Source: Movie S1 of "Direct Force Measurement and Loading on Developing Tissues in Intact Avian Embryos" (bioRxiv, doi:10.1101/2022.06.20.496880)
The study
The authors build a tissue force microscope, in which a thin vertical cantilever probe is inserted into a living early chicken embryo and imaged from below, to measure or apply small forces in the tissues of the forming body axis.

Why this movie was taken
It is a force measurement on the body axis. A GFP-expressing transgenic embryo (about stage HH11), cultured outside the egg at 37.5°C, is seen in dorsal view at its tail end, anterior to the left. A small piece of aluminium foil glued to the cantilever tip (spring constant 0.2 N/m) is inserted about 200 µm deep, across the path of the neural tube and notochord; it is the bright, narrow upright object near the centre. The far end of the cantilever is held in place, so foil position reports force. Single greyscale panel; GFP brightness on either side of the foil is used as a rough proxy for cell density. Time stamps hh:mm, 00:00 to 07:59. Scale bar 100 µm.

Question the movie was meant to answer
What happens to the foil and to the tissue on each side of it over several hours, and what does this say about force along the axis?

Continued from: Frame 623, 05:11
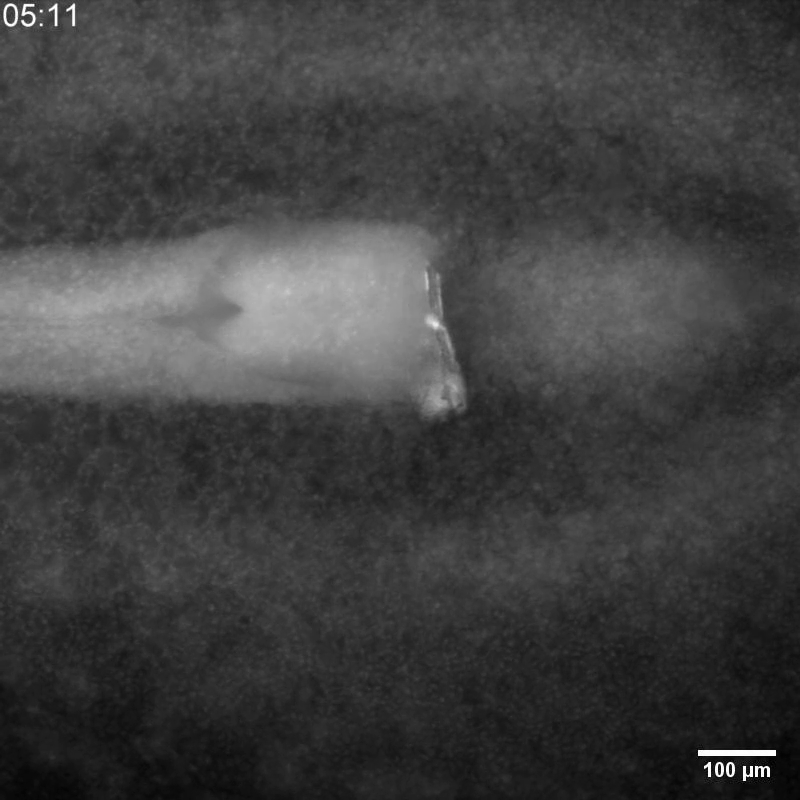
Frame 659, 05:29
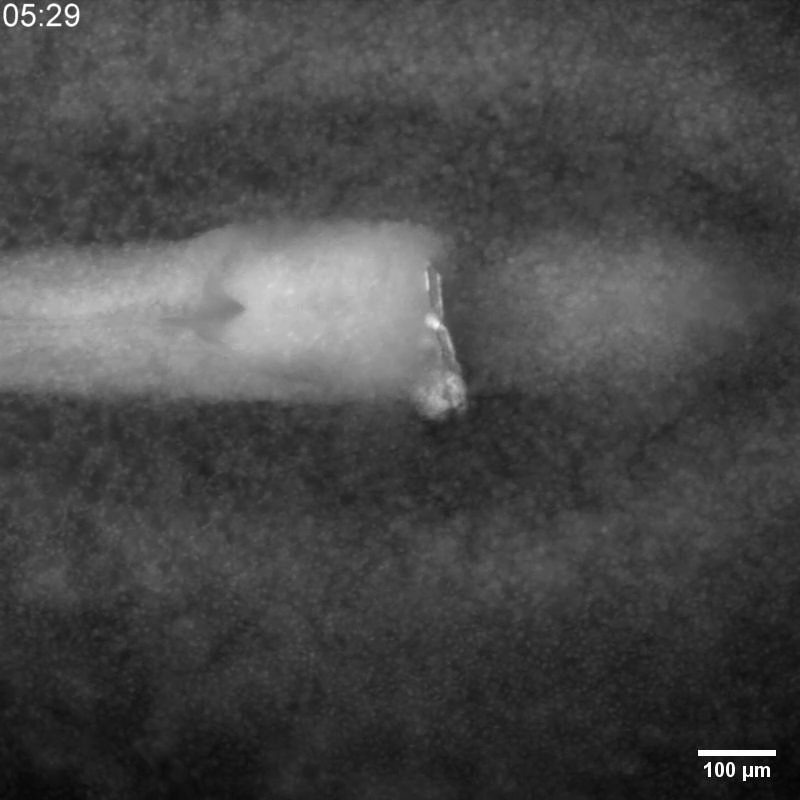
The axis goes on converging and closing slowly while the foil stays stalled. The foil hardly moves over these 18 minutes, so net force remains near 3.7 µN above the start, with no slip or release. The pit creeps about 3 µm tailward, close to its earlier pace, so the plate between pit and foil shortens by roughly another 1%. One margin of the axis may draw in by a few micrometres.

Beside the foil's free end, the corner of the plate seems to reach a little farther tailward than before. If real, this supports tissue slowly creeping around the obstacle, which would let cells keep arriving without raising the force, though brighter signal also makes a faint edge look farther out.

GFP rises in the plate, but equally in the flanks and behind the foil, mostly late in the interval, so this is illumination. The contrast across the foil persists, without clear evidence of further crowding. The dim gap behind the foil is now nearly 70 µm long, about 10 µm longer than half an hour ago, so the progenitor region is still drawing away.

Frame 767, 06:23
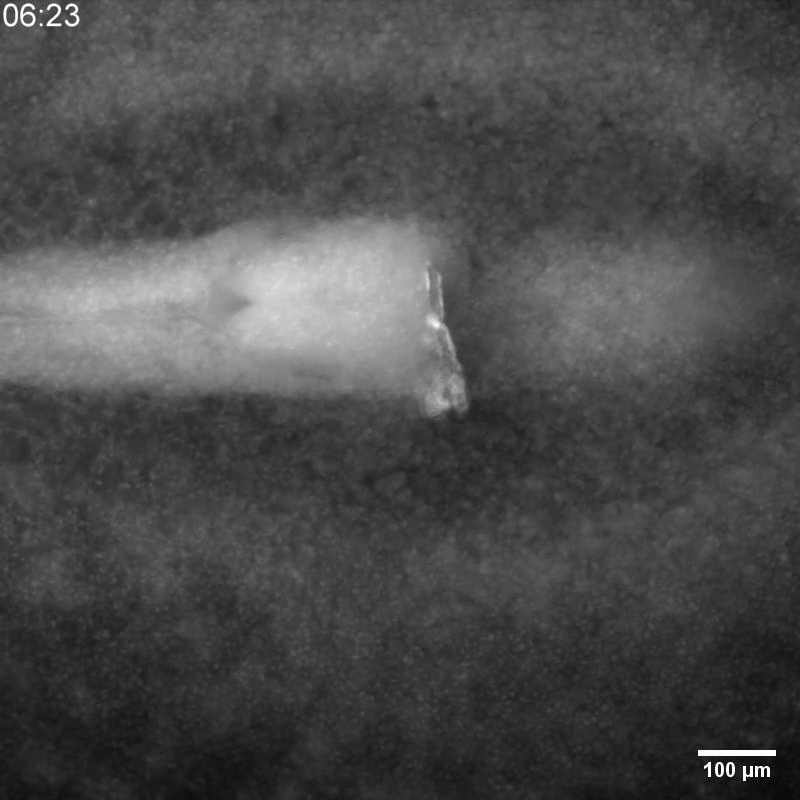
Neural tube closure is the main change in this interval, and it goes ahead while the axis stays in its standoff with the foil. The folds come together over the narrow anterior end of the groove, where the dark slit fades to a faint midline seam, so the open wedge shortens by roughly 40 µm. The remaining pit is also paler, probably because it is becoming shallower or being roofed over, although focus could contribute.

The pit's tip and the plate tissue creep about 8-10 µm tailward, so the plate between pit and foil shortens by another 3-4%. Farther forward the closing axis narrows by about 3-5%, mostly from one margin. The flanks beside the anterior axis, which had been nearly still, now slide tailward too, by about 6 µm, so the axis is no longer moving alone. The foil gains about 1 µm, leaving the net force close to 3.9 µN.

The plate's corner at the foil's end reaches little farther tailward, which weakens my suggestion of tissue creeping around it. The dim gap behind the foil levels off at just over 70 µm but darkens, while the progenitor tissue beyond it moves another 5-8 µm tailward. The foil does not follow at that pace, so no added pull is shown.

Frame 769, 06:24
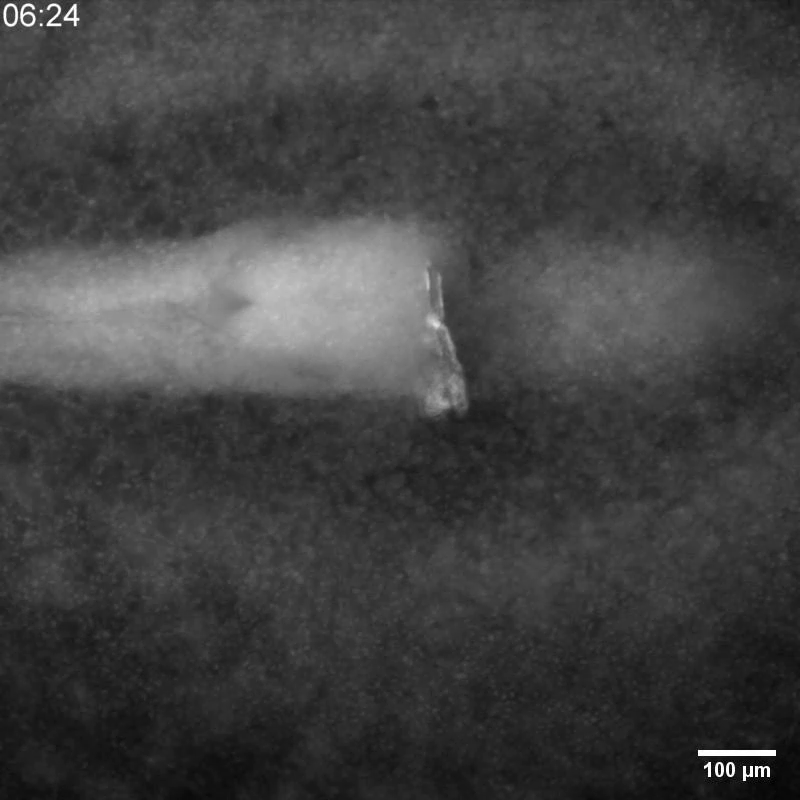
The embryo did not visibly change in this minute, and the axis remains in its standoff with the foil. The midline seam where the folds have met, the remaining pit and the axis margins all hold their positions. The foil does not move measurably either, so net force stays around 3.9 µN above the start, with no slip, tear or release. At the earlier pace the pit would advance well under 1 µm in a minute, so this stillness does not mean that closure or convergence has stopped.

GFP drops by a little over a tenth, by much the same fraction in the plate, the folds, the flanks, the tissue behind and the foil itself. Cells could not thin out this fast, and the foil carries no GFP, so this is another, milder lapse in illumination or exposure. The plate stays clearly brighter than the axis behind the foil, still consistent with thicker or more crowded tissue on the loaded side.

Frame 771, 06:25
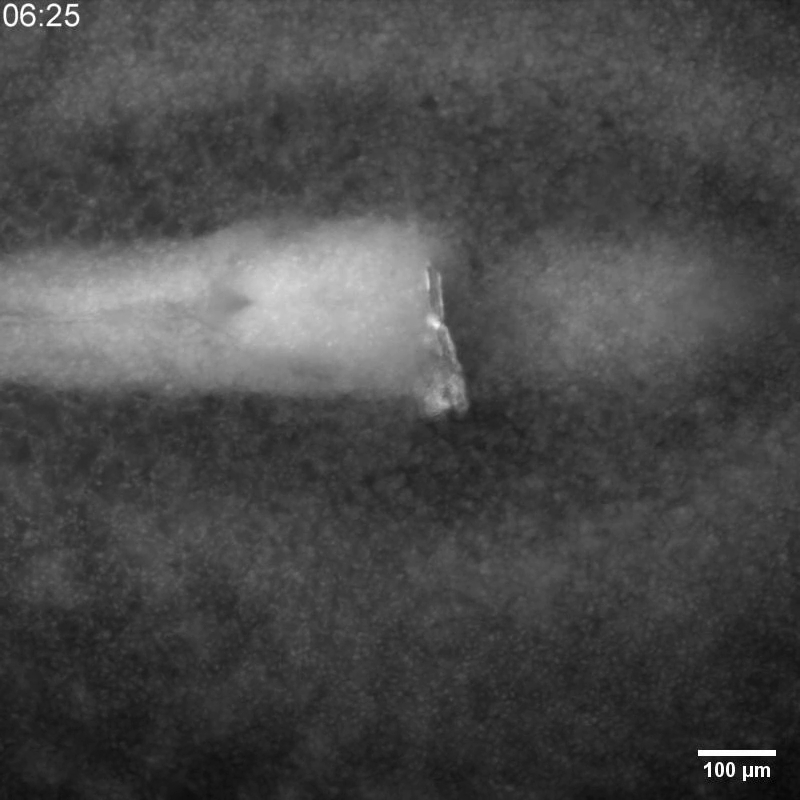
The embryo did not visibly change in this minute, and the axis stays in its standoff with the foil. The midline seam, the remaining pit, the axis margins and the corner of the plate beside the foil all hold their positions. The foil does not move measurably either, so net force remains around 3.9 µN above the start, with no slip or release. A minute is too short to show closure or convergence at the earlier pace.

GFP recovers by about a tenth in the plate, folds, flanks and tissue behind the foil, and the foil brightens with them, while no tissue moves. Cells cannot crowd together this fast, so the recovery supports reading the previous dimming as a brief lapse in illumination or exposure. The plate stays clearly brighter than the axis behind the foil, which is still consistent with thicker or more crowded tissue on the loaded side but does not show that crowding is increasing.

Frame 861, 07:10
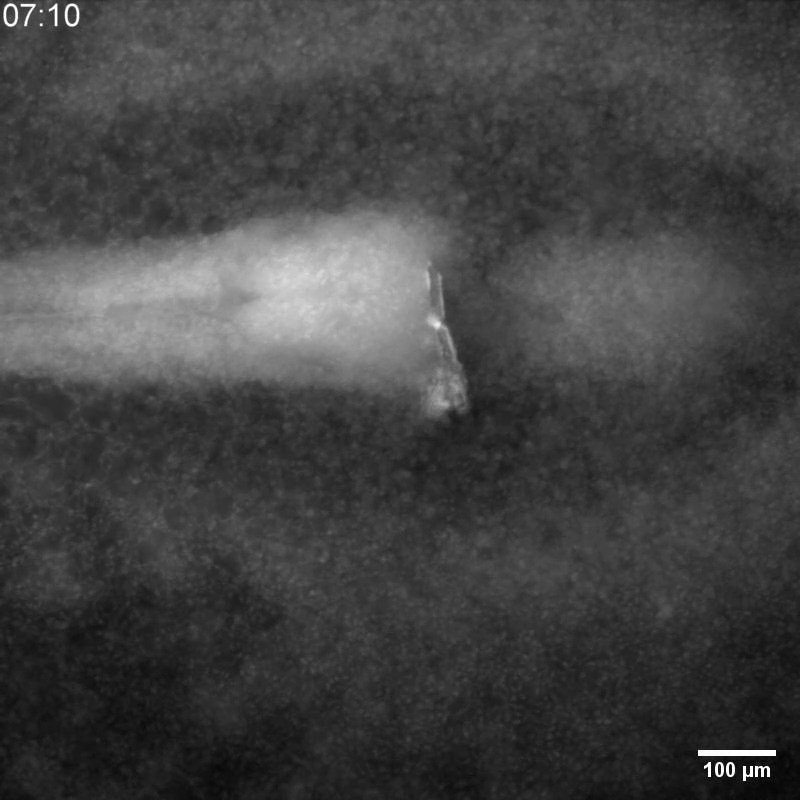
The axis pushes faster tailward against a stalled foil while the neural groove keeps changing. A curved edge, probably the lip where the folds are meeting, sharpens at the anterior side of the pit, and lip and pit tip both move tailward by roughly 10-15 µm. The plate tissue beside them travels about 10 µm, so this is mostly the whole region being carried along. The pit also becomes narrower, which fits closure without proving that it is being roofed over.

Tissue close to the foil advances only about 6-7 µm, so the plate is now shortening within its length and not only against the foil. The flanks beside the anterior axis slide tailward at about the same speed as the plate, so they may add to the push.

The closing axis narrows as one margin draws in by 5-10 µm. Near the foil that margin also shifts inward, while the opposite margin moves slightly outward past the foil's free end. The plate moves sideways by about 10 µm, but the flanks on both sides move the same way by 7-9 µm. Most of the shift is therefore a sideways drift of the embryo's tail end past the fixed foil, not the plate deflecting on its own.

The foil gains less than 1 µm, for a net force near 4 µN. The tissue behind it fades more than the plate does, so contrast across the foil grows without proving further crowding ahead.

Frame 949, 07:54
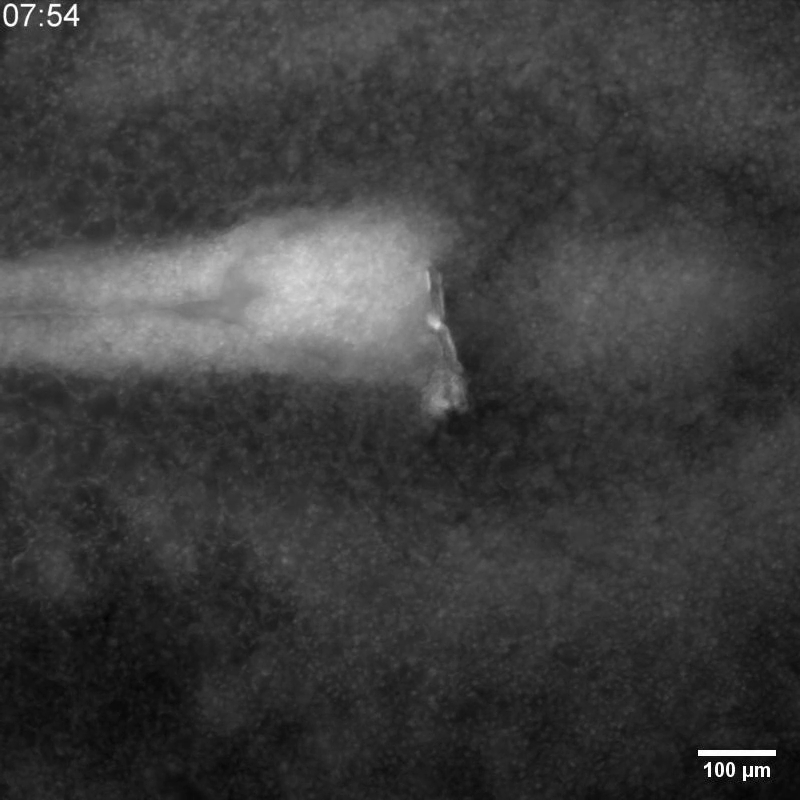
The closing groove is reshaping while the axis remains in its standoff with the foil. From about 07:30-07:40 the small pit grows into a broader, forked depression, and a dark slit re-emerges along the midline just anterior to it. The fold lip beside it shifts tailward by roughly 10-20 µm, while the pit's tip gains only a few micrometres. The folds are probably bending and tucking in unevenly, deepening the groove before they fuse. The flanking mesenchyme also becomes crisper, so a focal shift may exaggerate this. The slit was evidently not sealed, so roofing over of the pit is not supported.

The axis still converges: one margin draws in by about 10 µm beside the groove. The plate just ahead of the foil, broad until now, narrows too, by about 15 µm. Its tissue still creeps tailward, about 7 µm in mid-plate but only 3-4 µm near the foil, so lengthwise shortening continues.

The foil does not move measurably, so net force stays around 4 µN above the start, without slip. GFP behind the foil fades by about 15%, against about 5% in the plate and flanks. The dim gap itself is no longer than before; instead the whole progenitor region behind it dims, while moving only 2-4 µm. It is probably thinning or sinking out of focus, and the still foil shows no added pull.

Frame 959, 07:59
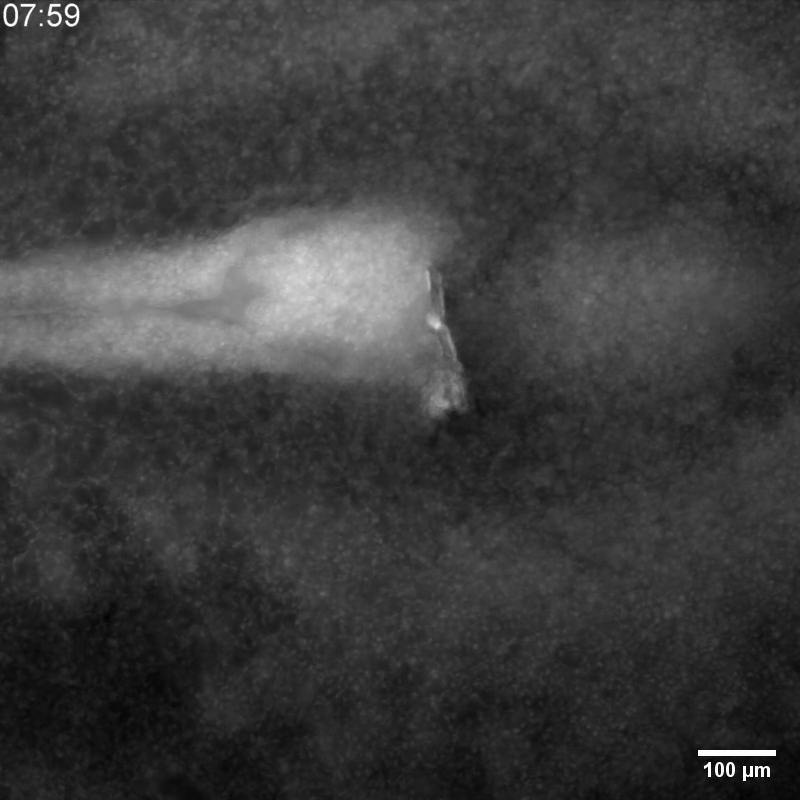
The embryo did not visibly change in these five minutes, and the axis ends the recording still in its standoff with the foil. The forked depression, the midline slit anterior to it and the axis margins hold their positions, so the reshaped groove is not a momentary flicker, although a lasting focal shift could still exaggerate its depth. GFP is steady within the usual flicker.

The foil does not move measurably, leaving the net force around 4 µN above the start, without slip or release. Over the eight hours, the axis loaded the foil mostly in the first three and a half hours, then added less than 1 µN more as the foil crept to a plateau, while the folds kept converging and the plate ahead shortened. The lasting GFP contrast supports thicker or denser tissue ahead and sparser tissue behind. This fits a push from the elongating axis, with tissue probably yielding or rearranging enough to cap the force. The tissue behind has drawn away from the foil, but foil position gives only net force, so a smaller posterior pull cannot be excluded.

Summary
Progenitors at the tail end feed cells into the chick body axis. In other work, the flanking presomitic mesoderm squeezes the axial tissues, which then push on the progenitors behind (PMC11466625). The foil blocked this path. By 01:00 it had moved about 9 µm tailward, though 4 µm came in the first two minutes and is partly settling. It reached 16 µm by 03:26 and stopped at about 20 µm by 07:10, a net rise of about 4 µN.

The axis kept changing as the foil stalled. Plate tissue and the pit of the neural groove flowed tailward, so pit to foil shortened by about a quarter, and the closing axis narrowed by roughly a third. The plate just ahead of the foil stayed broad until about 07:10. Folds kept closing, although a midline slit reappeared after about 07:30. GFP contrast across the foil grew, mostly before 03:30 and again at the end, when the tissue behind faded. The dimmings at 03:27, 03:31 and 06:24 were illumination lapses. Tissue probably compresses, thickens and rearranges enough to cap the force.

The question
The foil is pushed tailward, quickly and then ever more slowly, reaching a plateau without a slip. Tissue ahead becomes brighter and shorter, while a dim gap opens behind. The axis therefore exerts a net tailward force of a few micronewtons, best explained by a push from ahead.

The movie answers this partly: clearly for the foil's direction and the density contrast, less so for the force's source. Compare 00:00 with 03:26 for displacement, 04:07 for contrast, and 06:23 and 07:59 for the plateau and gap. In the paper's foil-only control the foil stays within about 2.5 µm over 48 minutes, so the displacement here is well above that noise. Foil position gives only net force, so pull from behind remains possible. Settling, focus and flicker limit precision, and no unblocked embryo is shown.

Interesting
1. The gap behind the foil is barely present at 00:00, opens mainly between about 02:30 and 06:00, and then stays near 70-75 µm. Progenitor tissue moves tailward there several times faster than the foil, so it draws away without contact from ahead. Whether it also pulls on the foil, or thins because its supply of cells is cut, is unknown. Track labelled cells behind the foil, and cut the axis ahead.

2. The plate shifts sideways by roughly 40-50 µm, past one end of the foil, but the flanks on both sides drift the same way. Much of this is therefore the tail end moving past the fixed foil, with perhaps some deflection toward the less obstructed side. The shift is clear, the mechanism a guess. Reverse or centre the foil and track both flanks.

3. Tissue flow continues while force is nearly flat, so shortening goes on without much added load. Plate tissue travels almost as far as the pit, so fold closure explains only a small part. Early on the shortening lies in the last stretch before the foil; after about 05:30 it spreads into the plate, as the anterior flanks also start moving tailward. The tissue probably flows or rearranges under stress. Label plate cells to measure strain directly, then withdraw the foil and look for recoil, with and without myosin inhibition.

